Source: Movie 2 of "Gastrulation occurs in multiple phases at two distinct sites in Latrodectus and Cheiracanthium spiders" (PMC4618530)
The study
The authors film living embryos of three spider species, trace individual cells by hand, label cells with the dye CM-DiI and cut sections, to study how cells move from the surface to the deep layer during gastrulation.

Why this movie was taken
It is one of two traced Latrodectus mactans (black widow) embryos in the paper's Fig. 3 ("Lm embryo 2"). It is a single external view of a living, untreated embryo in mineral oil, which clears the chorion. The colours are false colour painted on chosen cells, not fluorescent markers. Red and pink: cells assigned to the prospective cumulus (dorsal organizer). Yellow and orange: cells assigned to other prospective mesendoderm. Blue: examples of cells assigned to the surface layer. Dots: positions of cells that become visible during the movie. Original capture was every 3–5 min; the movie covers about 21 h in 84 frames. No clock or scale bar in the frames; eggs are 0.7–1.0 mm across.

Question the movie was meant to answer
Which traced cells leave the surface, where and when, and do the coloured groups differ?

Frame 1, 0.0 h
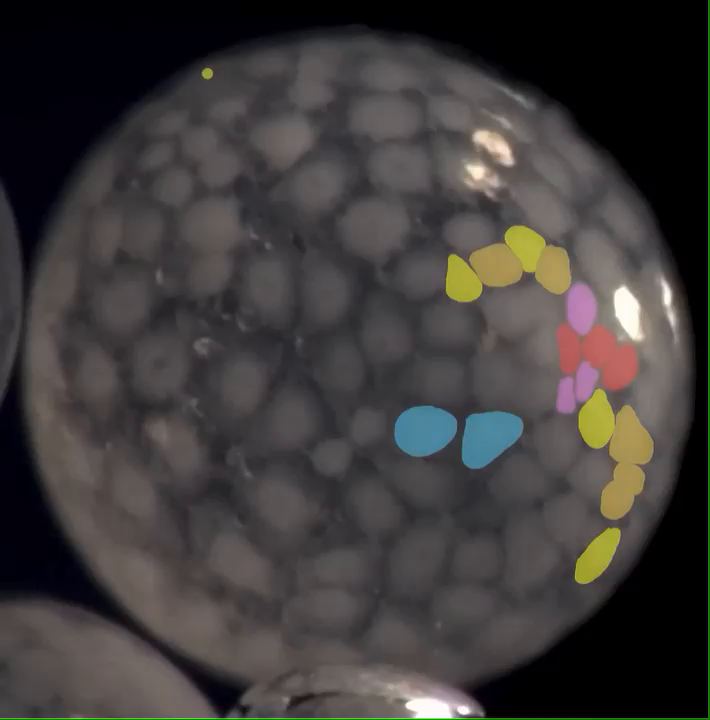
A black widow embryo at this stage is a single layer of yolk-rich cells around a large yolk mass. In the related spider *Parasteatoda* this layer is continuous: each pale body is a nucleus with its surrounding cytoplasm, and the cell's membrane lies some distance away across yolk [PMC4982120]. There the layer condenses into a germ disc, and cells later enter at its centre and its rim [PMC4982120]. The cumulus is a deep cluster that forms at the centre, travels beneath the surface toward the rim and, through Dpp (BMP) signalling, sets the dorsal side [PMC5574703]. Whether *Latrodectus* internalizes cells in the same place and order is what the tracing tests: which cells sink, where and when, and whether cumulus precursors behave differently from other mesendoderm.

Here the embryo is still a blastoderm: large, pale, rounded bodies, roughly a tenth of the egg's width, cover the visible face. The darker bands between them are probably yolky cell margins rather than gaps. No pit, groove or dense disc is evident. The six cumulus-assigned cells already lie in a tight cluster, several of them smaller than their neighbours, probably after recent division. The other mesendoderm-assigned cells flank them on both sides, together forming an arc, while the two surface-assigned cells sit apart on its concave side. All these cells are still superficial; a dot at the far edge marks one more mesendoderm cell not yet in view. Their groupings come from the authors' tracing, so this frame does not itself show that their fates are fixed.

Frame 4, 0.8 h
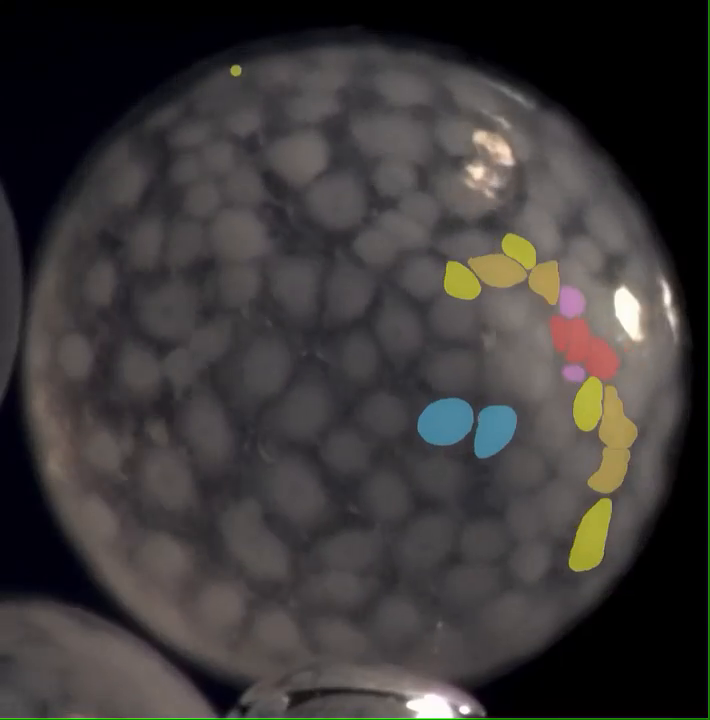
Cumulus-assigned cells are leaving the surface, the first traced cells to do so. One of the two small cells at the edge of the cluster keeps its outline for about 0.3 h, shrinks to a dot by 0.5 h and is gone by 0.8 h. Its neighbour and the larger cell at the opposite end also lose exposed area, while three others remain at the surface, packed close together. Shrinkage to a point without visible daughters fits ingression of individual cells, probably by apical constriction, though neighbours spreading over them could look the same. The small sizes I attributed to recent division may instead have been early ingression.

All the flanking mesendoderm cells and both surface-assigned cells stay exposed, so the groups already differ in timing. Cells across the face shift toward the cluster while the flank nearest the embryo's edge moves slightly the opposite way, which suggests convergence rather than rotation of the whole egg. No open pit is visible.

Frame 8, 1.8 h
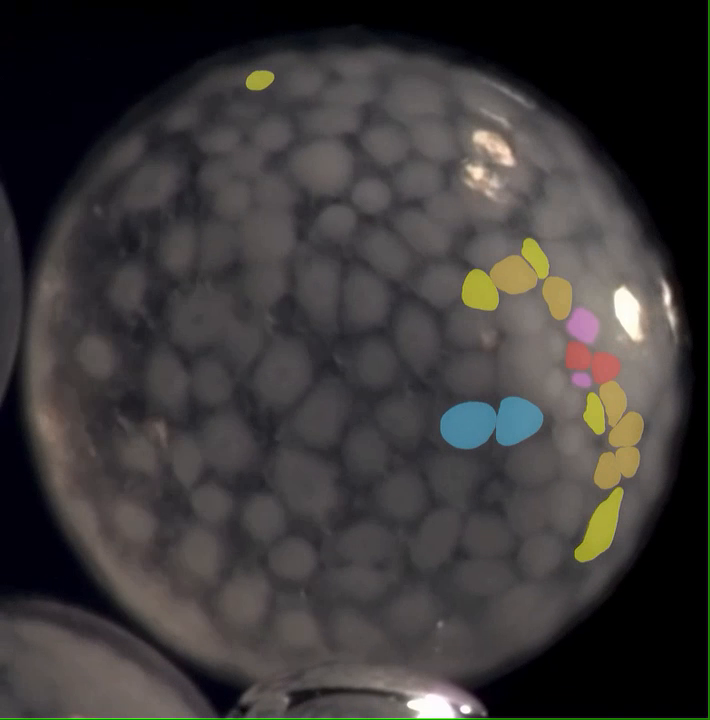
A second cumulus-assigned cell has left the surface. The cell on the cluster's inner side, toward the surface-assigned pair, narrows to a sliver by 1.3 h, is a speck by 1.5 h and is gone by 1.8 h. Its neighbours close in without leaving a pit, again fitting one-by-one ingression, probably through a shrinking apex. Four cumulus cells remain exposed. The larger end cell has regained area, so its earlier shrinkage, which I grouped with ingression, was reversible. The small one dips and partly recovers.

Two mesendoderm-assigned cells on the flank nearer the surface-assigned pair divide at about 1.0 h, and all four daughters stay superficial, so division here does not itself carry cells inward. The mesendoderm cell bordering the cumulus narrows sharply and loses area, possibly starting to ingress. The surface-assigned cells stay broadly exposed.

Convergence continues: the surface-assigned pair moves toward the cluster, and a distant mesendoderm cell comes into view over the embryo's edge.

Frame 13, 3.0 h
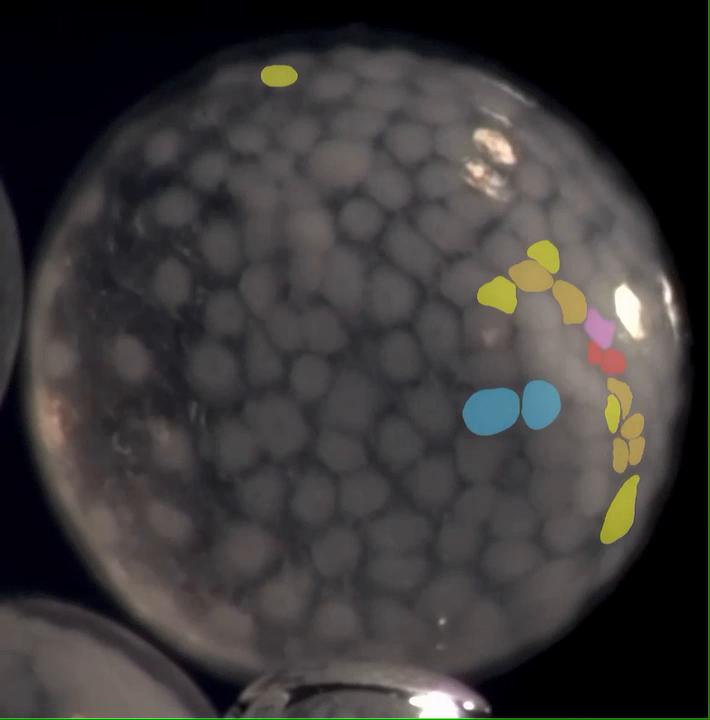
A third cumulus-assigned cell has left the surface: the small cell bordering the mesendoderm flank is a speck by 2.0 h and gone by 2.3 h, so its partial recovery earlier was only a pause. Of the three still exposed, the inner small cell loses much of its area while the large end cell stays broad. The cells continue to sink one at a time, with no visible pit.

No mesendoderm-assigned cell has left. The one I suspected of ingressing is still exposed and narrowed, as are its neighbours, so any entry is slower than in the cumulus group; part of their narrowing is foreshortening near the embryo's edge.

The surface-assigned pair stays broad and undivided, and moves toward the cluster with cells across the face. Because nearly everything now shifts the same way, some whole-embryo rotation is possible. Still, the two mesendoderm flanks draw closer together, which supports convergence, probably by cells crowding toward the internalization site.

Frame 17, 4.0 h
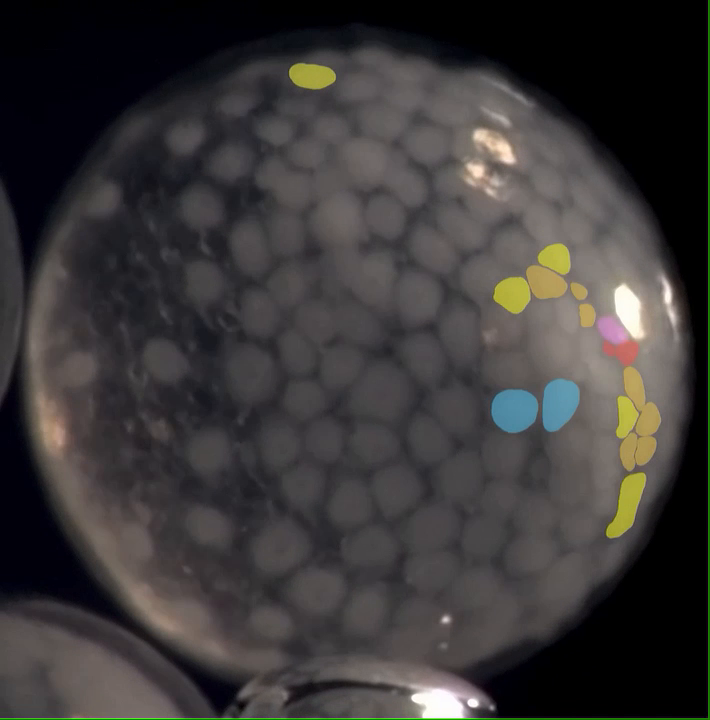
The cumulus group has paused: its three remaining cells are all still superficial, 1.7 h after the last one left. The smaller inner cell keeps shrinking toward the point its predecessors reached before disappearing, but it has not gone.

The mesendoderm cell next to the cumulus, on the flank away from the surface-assigned pair, stays broad until 3.5 h, narrows by 3.8 h and is two small cells by 4.0 h. It has divided, but the daughters together expose only about half the earlier area, so they may already be sinking or partly overlapped by neighbours. The mesendoderm cell I suspected of ingressing on the other flank has not narrowed further, which weakens that reading.

The surface-assigned pair stays broad and undivided. Cells on the far side advance more than those near the cluster, leaving behind them a darker region with few, widely spaced nuclei. Rigid rotation alone would not thin them this way, so blastoderm cells are probably condensing toward the internalization site. The darker region is probably not bare yolk: in *Parasteatoda*, the cells left outside the disc become very large, thin and yolk-filled and still cover it [PMC4982120].

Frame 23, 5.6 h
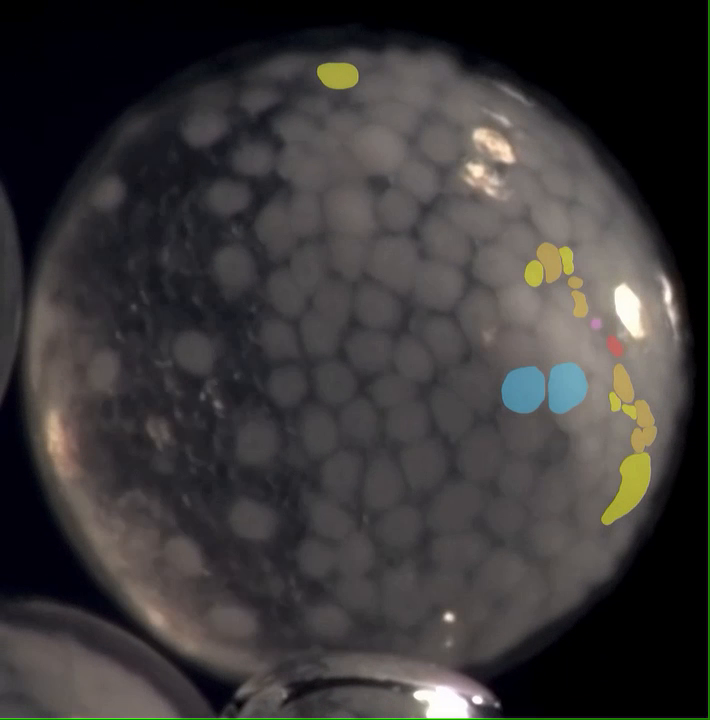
The cumulus group resumes internalizing after its pause. A fourth cell, the small inner one, dwindles to a speck and is gone by 4.6 h. The cell bordering the recently divided mesendoderm daughters then loses most of its exposed area by 4.8 h and, after fluctuating, is a dot at 5.6 h. Those fluctuations fit a pulsed or incompletely held apical constriction. The last cumulus cell is smaller but still exposed.

No traced mesendoderm cell has left. One on the flank nearer the surface-assigned pair divides at about 4.8 h, and its two daughters together expose much less area than it did. The daughters seen at 4.0 h had partly re-expanded by 4.6 h, weakening my suggestion that they were already sinking. Two cells at the other flank's outer end narrow, perhaps early ingression, while the farthest cell on the nearer flank broadens.

The surface-assigned pair stays broad and advances while the cumulus cells shift toward it. These opposed movements favour convergence over rotation. The sparsely nucleated extraembryonic side continues to widen, and the condensing sheet now meets it along a recognizable edge.

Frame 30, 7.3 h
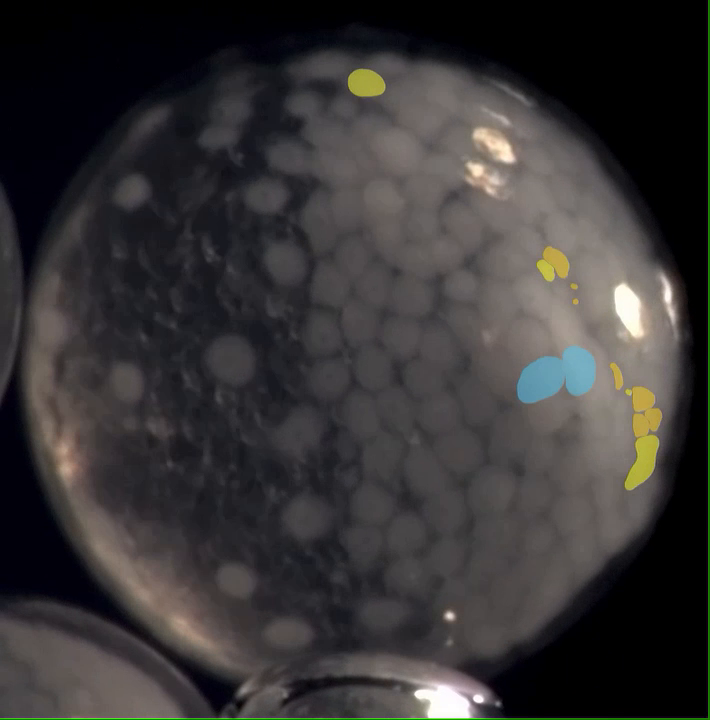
The cumulus group finishes internalizing, and the other mesendoderm begins to follow almost at once. The larger of the last two cumulus cells disappears between 5.8 and 6.1 h, while the one already reduced to a dot persists until 6.1 h and is gone by 6.3 h. Exposed area therefore does not predict exit order, and cells probably differ in how fast they constrict.

The first traced mesendoderm cells then leave. One of the two daughters born at 4.8 h on the flank nearer the surface-assigned pair is gone by 6.6 h, and its sister is a speck. A small cell in the other flank narrows to a sliver and is gone by about 7.1 h. The daughters seen at 4.0 h are now specks, so their re-expansion only delayed sinking. Mesendoderm bordering the former cumulus has shrunk most, suggesting that ingression spreads outward from there; foreshortening alone cannot explain this, since more peripheral cells stay broad.

The surface-assigned pair stays exposed and undivided, advancing toward the vacated site. The sheet's trailing edge also advances and the yolky extraembryonic region outside it widens, so condensation continues.

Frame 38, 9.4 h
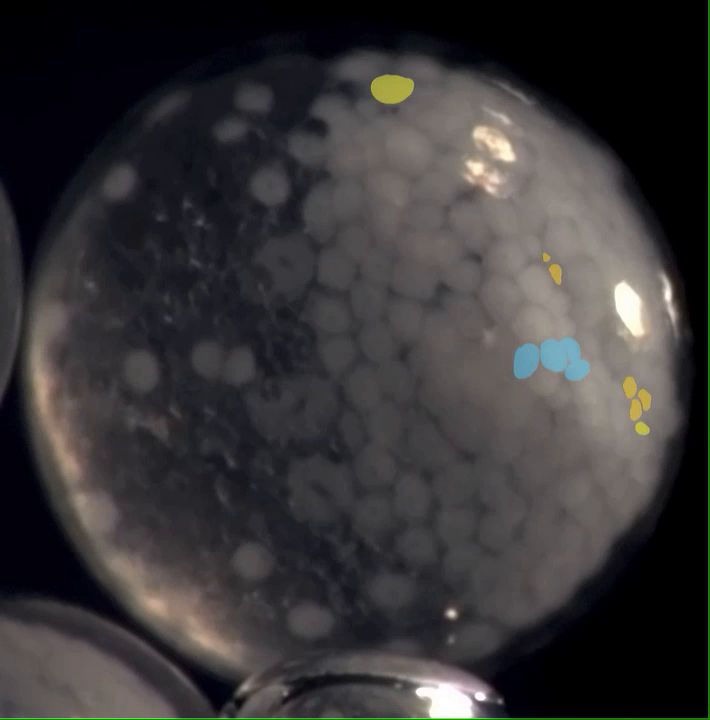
The mesendoderm is now internalizing cell by cell on both flanks. The two specks away from the surface-assigned pair are gone by 7.8 h, and a small cell beside them has left by 8.9 h. On the other flank, a sliver is gone by 8.1 h and a speck by 8.6 h. The outermost cell there, broad at 7.3 h, loses most of its area by 8.6 h, so shrinkage has reached farther from the former cumulus site, supporting outward spread. The distant mesendoderm cell stays broad, as expected if it has yet to reach the zone.

Division accompanies this. A mesendoderm cell splits at about 8.3 h, and one daughter dwindles to a speck. Both surface-assigned cells also divide, by 8.1 and 9.1 h, but all four daughters stay exposed, so division alone does not send cells inward. An isolated extraembryonic cell becomes dim and ring-like, then splits by 8.6–8.9 h; similar cells near the sheet's edge are probably in mitosis.

The sheet's edge advances until about 8.5 h, then drifts back together with the cells outside it, as a turning embryo would carry them. Its small net movement does not mean that condensation has slowed. Measured along the curved surface, the distant mesendoderm cell closes on the surface-assigned cells by about a tenth, and the two flanks also draw closer.

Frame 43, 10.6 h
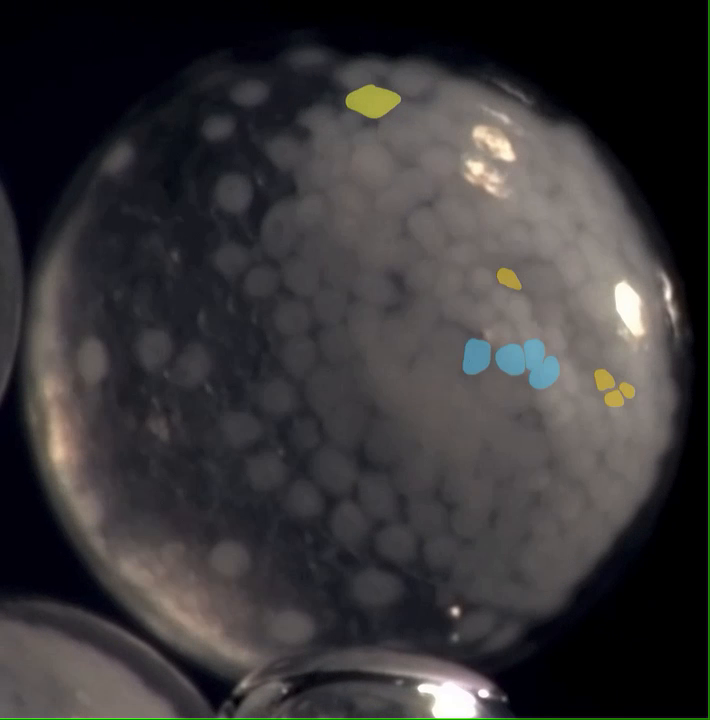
Mesendoderm continues to leave the surface one cell at a time, with two more exits, one from each flank. The cell at one end of the group of four shrinks to a speck by 9.6 h and is gone by 9.9 h. On the opposite flank, the speck seen at 9.4 h briefly re-expands at 9.9 h, shrinks again and is gone by 10.6 h, resembling the pulsed shrinkage seen in the cumulus group. One small cell remains there and three on the other flank. The distant mesendoderm cell stays broad.

All four surface-assigned daughters stay exposed, as expected if surface fate persists through division.

At the sheet's edge, dim ring-like cells give way to rounded pairs by about 10.1 h, supporting the mitosis reading.

Traced cells, sheet and isolated extraembryonic cells all shift together, away from the mesendoderm flanks' side and fastest near the middle of the face. This fits whole-embryo rotation, so the sheet edge's movement is not evidence of spreading. The flanks show little clear further convergence, but the distant mesendoderm cell gains slightly on the central cells along the curved surface, so condensation has probably not stopped.

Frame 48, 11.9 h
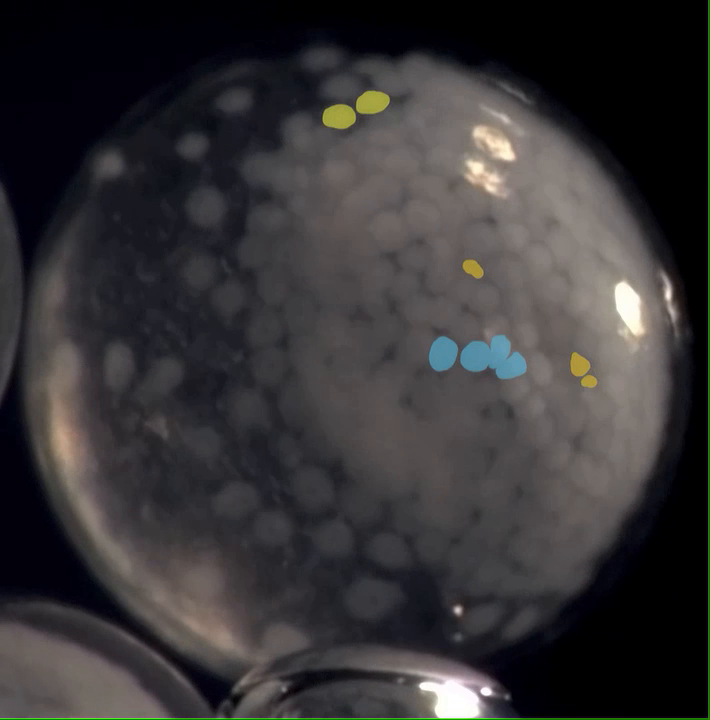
Mesendoderm keeps sinking slowly: one more traced cell leaves, from the flank away from the surface-assigned pair's daughters. Of the three cells there, the outermost narrows by 11.4 h, persists as a small sliver at 11.6 h and is gone by 11.9 h. A neighbour has also lost area. The lone cell on the opposite flank changes shape and is somewhat smaller at the end, but after its relatives' reversals this alone does not show commitment to ingress.

The distant mesendoderm cell elongates by 11.1 h and divides by 11.4 h. Its daughters round up, stay superficial and together expose about as much area as the mother did. Daughters born nearer the former cumulus site often shrank after division, so position or timing, rather than division itself, probably triggers constriction.

All four surface-assigned daughters remain exposed. Traced cells, sheet and extraembryonic cells still shift together, so rotation continues. Beneath that shared drift the sheet is still condensing: allowing for the egg's curvature, the distant pair comes about a tenth closer to the lone central cell.

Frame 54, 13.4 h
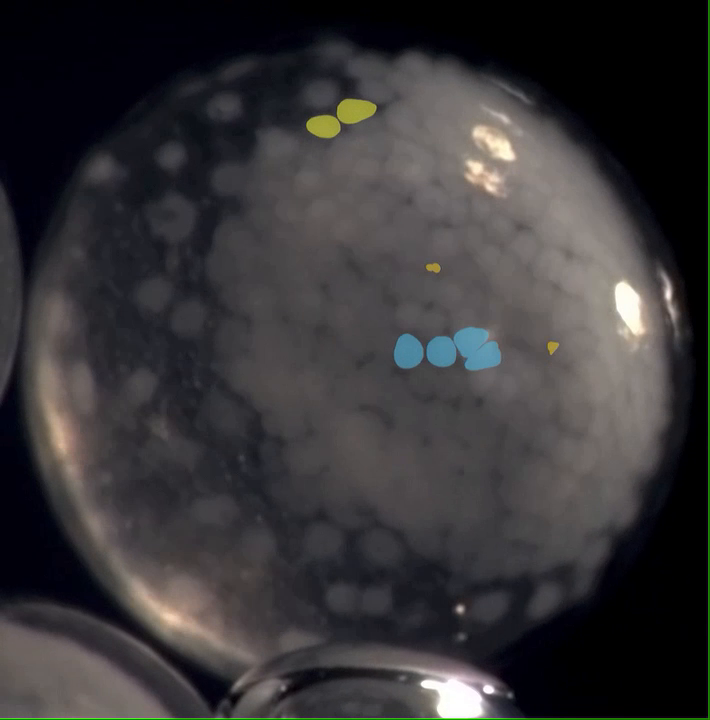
The last central mesendoderm is nearly all internalized. On the flank away from the surface-assigned group, the smaller of the two cells is gone by 12.1 h, and the larger then narrows gradually to a speck. The lone cell on the other flank enlarges slightly until 12.4 h, becomes notched, then pinches into two lobes and is tiny by 13.4 h. Without full-sized daughters, that shape fits neighbours closing over a sinking cell better than ordinary division, though a late division cannot be excluded.

All four surface-assigned daughters stay exposed. The two touching ones broaden somewhat, perhaps helping cover area vacated by sinking cells.

The distant mesendoderm daughters also remain broad, so 2 h after division they show no sign of ingression. They draw modestly nearer the lone cell, against what rotation alone predicts, suggesting slow approach to the internalization zone. The rest of the sheet and the isolated extraembryonic cells still drift together. Just outside the sheet's edge, another cell dims, then becomes a pair by about 12.9 h, as in earlier mitoses.

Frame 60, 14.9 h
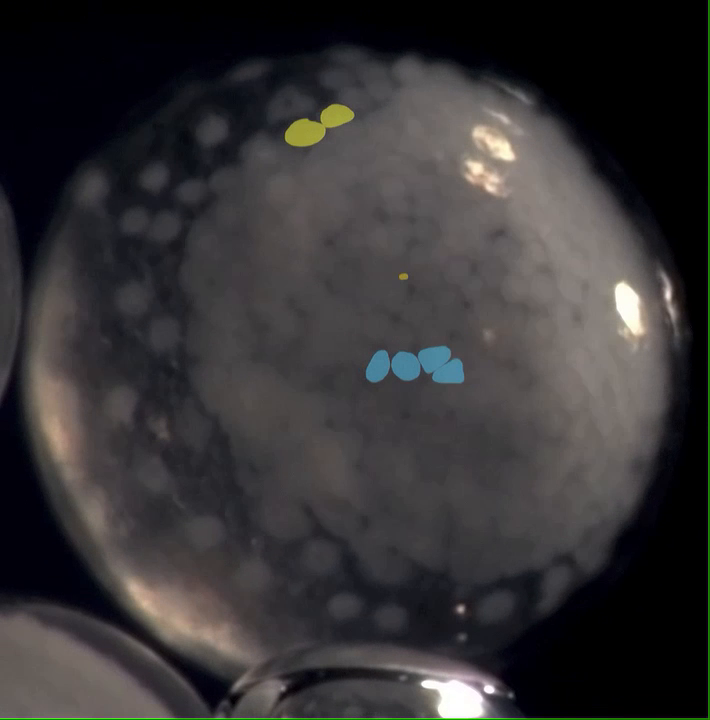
The central mesendoderm is almost fully internalized. The last traced cell on the flank away from the surface-assigned group dwindles to a point by 13.9 h and is gone by 14.2 h, emptying that flank. On the other flank, the two lobes separate by 13.7 h into tiny patches that persist for about an hour, then only one remains at 14.9 h. This lasting separation makes a late division of the ingressing cell more likely than I allowed, with one daughter probably now inside. Neighbours bridging a single apex could still split it this way. The patches swell and shrink meanwhile, again suggesting pulsed constriction.

All four surface-assigned daughters stay exposed. Their modest area loss is within earlier fluctuations, but it undoes the broadening I linked to covering vacated area.

The distant mesendoderm daughters remain broad and no longer approach the ingression site. Sheet and isolated extraembryonic cells keep drifting together, so what remains is mainly rotation and condensation has probably come to rest. Extraembryonic cells keep dividing: one that was ring-like at 13.4–13.7 h is a pair by 13.9 h.

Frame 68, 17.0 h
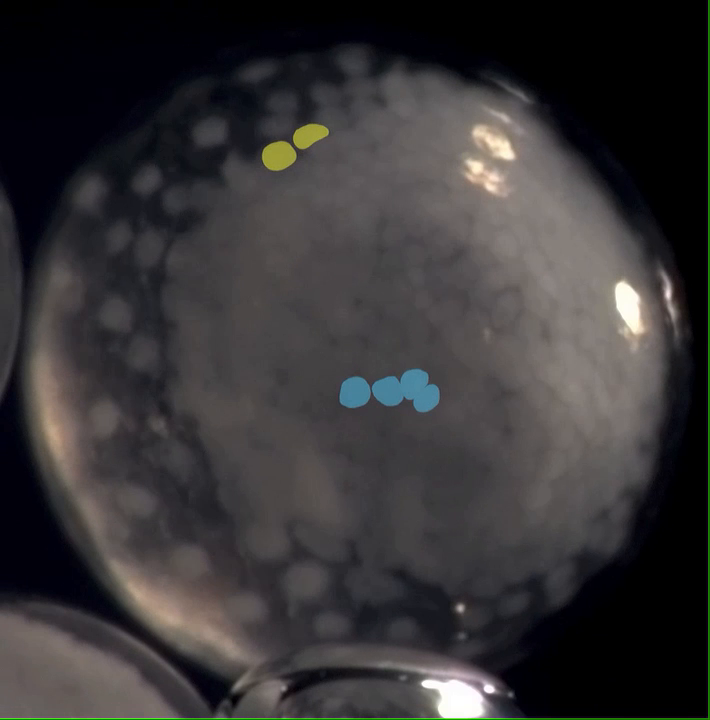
The last traced mesendoderm cell near the former cumulus leaves the surface: the remaining speck is gone by 15.2 h and does not reappear. It had been tiny since 13.4 h, so this final closure was slow, and no opening marks the spot, again fitting ingression under a resealing sheet. Central traced mesendoderm therefore took roughly 8.5 h to sink, starting only after the cumulus group had gone.

The four surface-assigned daughters stay broad and in contact as a chain, fluctuating in outline but not shrinking toward points. Nor do the distant mesendoderm daughters ingress, though one is narrower at the end. They lie at the sheet's margin and keep a constant distance from the surface group along the curved surface while both drift the same way. That fits continuing rotation with condensation finished, so their slow approach to the ingression site ended before they reached it. Mesendoderm assignment there probably reflects a later or separate entry, which has not begun; in *Parasteatoda*, gastrulating cells enter at the disc's rim as well as its centre [PMC4982120].

